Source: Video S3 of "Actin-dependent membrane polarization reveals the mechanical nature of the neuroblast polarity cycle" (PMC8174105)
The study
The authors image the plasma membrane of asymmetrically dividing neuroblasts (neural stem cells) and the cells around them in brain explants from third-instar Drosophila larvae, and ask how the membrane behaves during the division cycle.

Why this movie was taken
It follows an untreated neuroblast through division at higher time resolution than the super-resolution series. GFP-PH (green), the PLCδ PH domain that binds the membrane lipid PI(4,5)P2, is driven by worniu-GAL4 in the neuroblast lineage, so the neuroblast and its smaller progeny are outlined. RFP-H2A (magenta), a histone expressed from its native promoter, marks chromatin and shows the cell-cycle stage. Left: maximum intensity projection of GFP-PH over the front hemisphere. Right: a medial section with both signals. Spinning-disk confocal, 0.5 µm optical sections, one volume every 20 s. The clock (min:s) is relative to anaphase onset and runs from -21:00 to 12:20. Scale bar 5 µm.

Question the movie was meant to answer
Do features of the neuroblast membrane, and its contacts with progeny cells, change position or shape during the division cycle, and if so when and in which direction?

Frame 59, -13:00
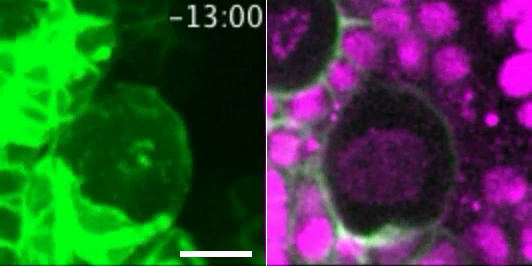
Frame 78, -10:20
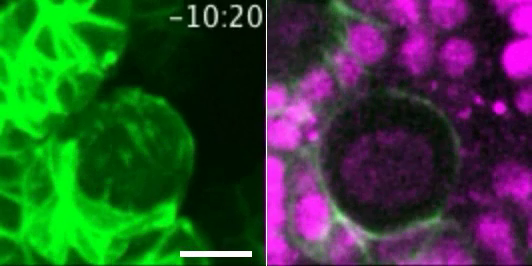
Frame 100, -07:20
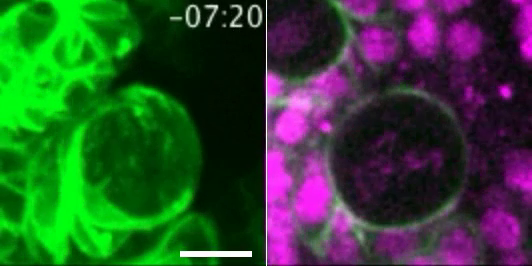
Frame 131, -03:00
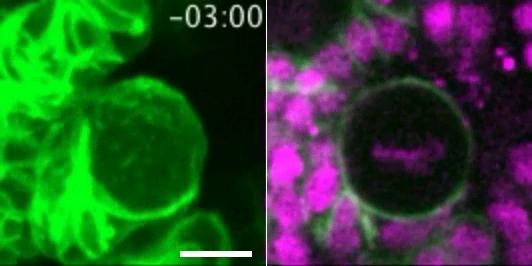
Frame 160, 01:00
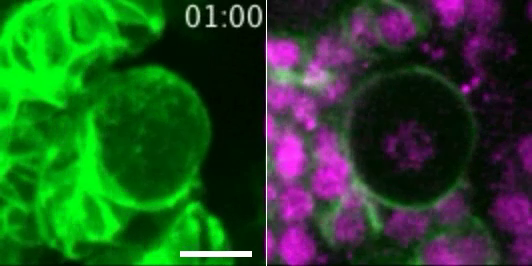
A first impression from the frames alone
The progeny contact becomes a deep cup in early mitosis and is withdrawn in anaphase. Seen: the progeny border is nearly straight and low at -16:40, becomes concave by -13:00, climbs both flanks until about -08:00, stays high through metaphase, and slides down between about 01:40 and 03:40. Known: mitotic rounding can reshape neighbours. Inference: the stem cell's cycle imposes a reversible change on postmitotic or slower-cycling relatives, which could alter contact-dependent signalling only during polarisation. Cause (dragging, rounding or active progeny spreading) is open.

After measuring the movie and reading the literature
Daughter cells cup the stem cell during mitosis
In one filmed fly neural stem cell, the layer of daughter cells pressed against its base is reshaped from a nearly straight edge into a cup about 4 µm deep as mitosis begins and collapses as the cell divides, which the source paper already reports and draws.

What could not be tested comes first: no file gives 3D contact area, and no movie perturbs neuroblast or progeny alone. The measured cycle comes from 1 cell and one division.

A Drosophila neuroblast sits on a pad of its own smaller progeny. The reader noticed that the edge of that pad turns from a low straight line into a deep cup as the neuroblast enters mitosis and drops away in anaphase. This is real in this cell. I reduced the movie to 101 distinct volumes, outlined the neuroblast and followed the progeny border in the projection. Its sag grows from about 0.55 µm to about 4 µm by -8:00, holds through metaphase and is lost after about 3:00. The left lip climbs from 0.59 of the way down the cell to 0.28, then falls to 0.77 by 5:00.

A projection could be fooled by a depth shift, so I measured the medial section separately. The right edge of the bright basal arc widens from 36 to 64 degrees from the basal pole and narrows in anaphase. The left side could not be measured there.

Several results narrow the claim. The left flank starts before the right. Projected coverage rises and then returns to its starting fraction by metaphase, and the border's centre moves basally; a larger contact is not shown. Withdrawal mixes a 1.8 µm basal lip movement with a 2.3 µm apical rise as the cell elongates, drift not removed.

Other movies help little: 0 of 5 show the full cycle and 2 of 5 show part or an ambiguous part. The DMSO cell loses an already curved sheet at 2:00-3:40. In the LatA cell only the left of the border rises before drug while the right falls, and the left is not withdrawn by 4:20; that cell does not cleave, so this cannot separate actin from division.

The likeliest cause, untested, is that attached progeny membrane is carried by the neuroblast's actin-dependent surface movements, with rounding contributing. Active progeny spreading is not excluded. Altered contact signalling is speculation.

The source paper already reports the essentials. Its text cites this video for apical movement and relaxation of progeny contacts. Figure 2B segments the contact from this movie as bar, cup, bar. Figure 4G and the graphical abstract draw the cycle, and the Discussion weighs who drives it. Only lip numbers, asynchrony and non-monotonic coverage are additions, from 1 cell.

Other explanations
Mitotic rounding pressing a convex base into soft progeny, 25% as main cause. For: medial area falls 83 to 70 µm2 and roundness rises 0.76 to 0.89 over the same interval; the border's centre moves basally. Against: rounding alone does not obviously raise lips high on a flank. Likely contributes.
Active progeny spreading, 10%. For: progeny bear filopodia (Fig. 1D); ragged one-sided lamellae rise before drug in the LatA cell. Against: timing follows the neuroblast cycle.
Rotation or shift of projected depth, 5% as sole cause. For: centre of the border moves opposite to the lips; the cell drifts. Against: both lips rise and the medial arc widens.
Withdrawal as elongation alone: partial contributor; the apical edge moves 2.3 µm and the lip 1.8 µm (drift not removed).

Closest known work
PMC8174105 (opened; source, nearest): same movie, phenomenon, direction and timing, segmented in Fig. 2B. Left as new: only lip and arc numbers, flank asynchrony and non-monotonic projected coverage, from 1 cell.
PMC8641948 (opened, passages): apical actomyosin flow in early mitosis reversing at anaphase, a possible driver; progeny contact reshaping not described in passages read.
PMC10331462 (opened, passages): apical Arp2/3-dependent protrusions; basal cortex unchanged around anaphase onset; no progeny cup in passages read.
PMC6524966 (abstract opening only, not opened): actin-dependent Par flows.
PMC6138640 (abstract only, not opened): last-born daughter helps orient the next division.

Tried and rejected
Circle fit to the medial rim: jumped to neighbouring membranes; replaced by watershed outline. Lowest lip threshold: leaks. MIP arc by contiguity from the basal pole: breaks when the rim dims; replaced by a medial edge at 40% of the rise above the flank. Tissue drift by phase correlation: failed its synthetic test, discarded. LatA border trace: threshold-sensitive at centre and right; used for direction only. Signalling: no readout in any movie opened. Supplements 1, 7, 9 and 10 not opened; limit reached.

